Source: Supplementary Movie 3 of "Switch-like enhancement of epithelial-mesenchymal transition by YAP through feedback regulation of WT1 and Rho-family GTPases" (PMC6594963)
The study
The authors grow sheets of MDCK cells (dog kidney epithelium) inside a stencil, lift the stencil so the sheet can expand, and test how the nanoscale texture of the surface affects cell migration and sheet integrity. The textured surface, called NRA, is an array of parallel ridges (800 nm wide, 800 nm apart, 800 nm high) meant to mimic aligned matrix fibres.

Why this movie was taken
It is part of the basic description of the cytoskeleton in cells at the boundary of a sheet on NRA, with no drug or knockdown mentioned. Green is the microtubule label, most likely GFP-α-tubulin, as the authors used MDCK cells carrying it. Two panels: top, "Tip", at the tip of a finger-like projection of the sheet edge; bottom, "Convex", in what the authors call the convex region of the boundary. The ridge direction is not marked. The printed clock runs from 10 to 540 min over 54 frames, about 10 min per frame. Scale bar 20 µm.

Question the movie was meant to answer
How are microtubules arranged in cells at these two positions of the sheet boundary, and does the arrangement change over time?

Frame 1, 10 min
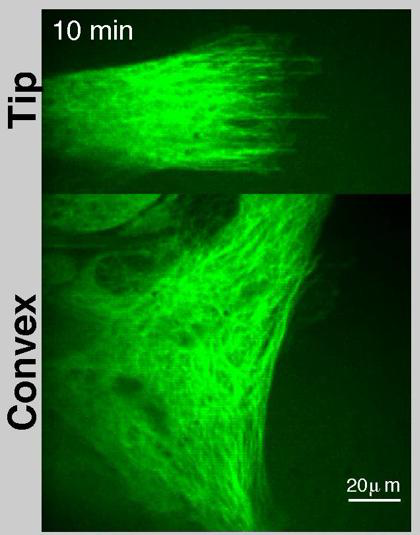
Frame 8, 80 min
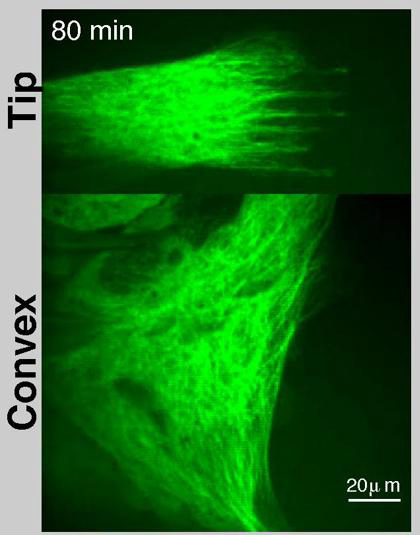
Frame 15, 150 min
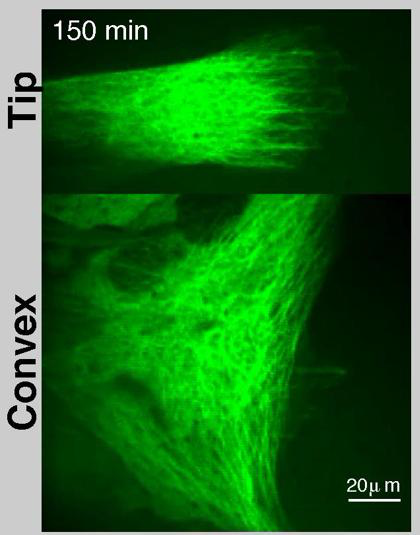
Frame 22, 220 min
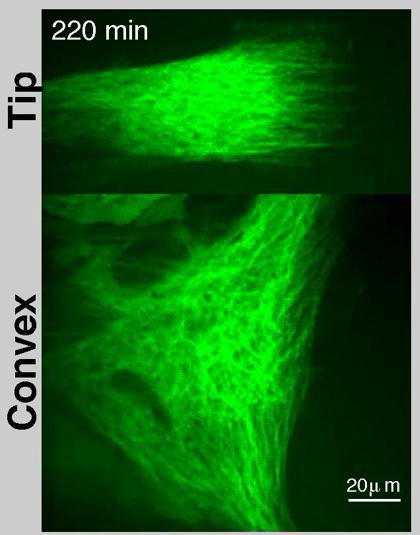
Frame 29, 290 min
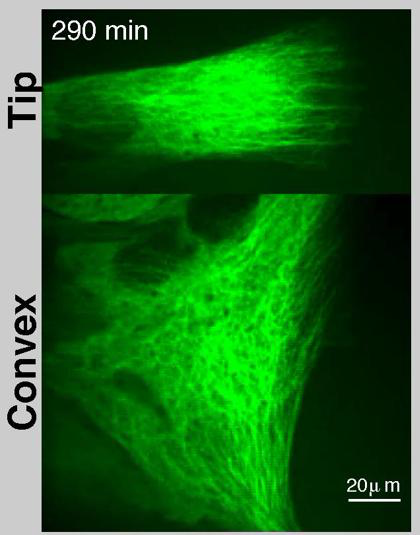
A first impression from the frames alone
The tip cell sheds lanes on one flank only, and that flank becomes a smooth, edge-parallel border. Seen: at 10-80 min the lower flank carries straight bundles that project forward. Over the movie this border shifts sideways into the cell by very roughly 10 µm, and from about 340 min it is a smooth, gently bowed line with microtubules running along it. The opposite flank keeps splayed bundles and later carries a lateral sheet. Inference: the cell gives up ridges on one side, narrows, and steers slightly. The lost flank comes to resemble the convex boundary, so one cell may hold both arrangements. That would make local edge state (protrusive or contractile) a better predictor of microtubule order than the cell's position on the boundary. The notes stress a stable axis and late widening, not this long-term one-sided loss.

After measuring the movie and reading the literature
Apparent one-sided lane loss is probably mostly drift
In the one tip cell filmed, ground seems to be lost on one side only, but its microtubule bundles all slide the same way together, probably because the picture drifted, and measured against those bundles the cell narrows on both sides, perhaps somewhat more on the lower one.

First, what could not be tested: there is one tip cell in one movie, no fixed substrate mark in its panel, and no actin, myosin or ablation. Drift is therefore an inference and contractility is untested.

A finger-tip cell on ridges advances by pushing microtubule bundles forward in separate lanes. The first reader saw its lower side move inward over nine hours and proposed that the cell sheds lanes on one side and turns that side into a convex-like border.

The raw movement is real. The lower border rises 34.8 px, about 13 µm by the movie's bar, while the upper border, relative to the advancing front, changes by 10 px or less.

The lanes inside the cell move as well. At fixed positions every forward bundle slides the same way, 15 px in total, equally in the upper and lower halves and without ridge-sized jumps. The nucleus follows at a similar rate, as do 8 of 8 patches in the tip panel. In the convex panel 13 of 16 patches move the same way, and those farthest from the free edge match the comb's rate. Image drift is the simplest reading. Against it, convex rates vary, one convex spike hardly moved, and frame-to-frame jitter is not shared.

Relative to the comb both flanks move in, in all 20 usable comparisons. Which moves more depends on the reference: the lower in 11 of 12 measured behind the front, the upper in 7 of 8 at fixed positions. A real lower excess of up to about 5 µm is thus not excluded. If the cell truly slid, every lane moved, and the event would be steering.

The conversion is not supported. The lower border is smooth in frames 1-8, rougher later, then smooth again; the upper border smooths too. Filaments beside the lower border stay within a few degrees of the cell's core axis. As that border nearly parallels the bundles, 'along the edge' and 'along the ridges' cannot be separated. The upper border is the tilted one with tilted filaments, from the start. Sheets form on both sides.

The source supplement shows phospho-myosin on both sides of a finger and little at its tip, and a still of this experiment with a two-fold different scale bar. That protrusive or contractile edge state goes with microtubule order is published, with perturbations, for MDCK cells (PMC12527913); groove trapping is also known (PMC6226003).

No other movie can test it. I judge the one-sidedness probably mostly drift over narrowing of both flanks, and of low interest.

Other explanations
1. The cell truly translates across the ridges, the comb sliding with it (about 18%). For: drift unproven, convex evidence mixed. Against: smooth rigid slip over about 3.5 ridge periods without hops, and similar motion in the other panel. It would be steering, not shedding on one flank.
2. Real, mainly one-sided shedding (about 12%). For: raw shift; front-referenced excess of lower over upper in 11 of 12 comparisons, up to about 5 µm; one lower lane fades. Against: upper flank moves in more at fixed x in 7 of 8; top structures fade as well. The further claim of conversion to a convex-like contractile border is not supported: lower filaments stay near the core axis, the border was smooth at the start, and it still makes a sheet and a spike around frames 24-39. Contractility is untested.
3. Threshold, saturation or bleaching: unlikely; three thresholds agree and the saturated fraction is stable at 0.6-1.0%.
4. Image rotation or tilted ridges: unlikely; motion is at fixed x, both halves shift equally and the core axis stays within 3 deg of horizontal.

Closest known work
Nearest: PMC12527913 (opened in passages). MDCK cells and mouse skin: microtubules perpendicular at convex protruding edges, parallel bundles at concave contractile edges; blebbistatin or photoactivated Rac1 turns them perpendicular. It already establishes that local edge state goes with microtubule order. Differs: flat substrate, no two flanks of one cell over 9 h; its convex/concave naming appears opposite to the source's.
PMC6594963 (source, opened with supplement): same system; both sides of a finger rich in phospho-myosin, tip weak.
PMC6226003 (opened in passages): microtubules trapped and aligned in nanogrooves, competing with on-ridge lamellipodia; single carcinoma cells.
PMC4510701, PMC10482382 (search results only, not opened): gap geometry and edge curvature select crawling or actin cable.
What is left as new: at most an unequal narrowing of one tip cell whose size depends on the reference chosen.

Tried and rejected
First front detector hit the panel border; discarded. Whole-panel phase correlation mixes crawling with drift and gave conflicting convex totals, +1.7 px and -9.7 px in y; replaced by patches. Ridge-periodicity search found no peak. Jitter matching was weak. Convex spike check was inconclusive. First angle measurement gave -14 and -13 deg at the late lower flank, which would have favoured the reader's view; it was biased by brightness gradients near the nucleus and replaced by a high-passed version validated on synthetic stripes.

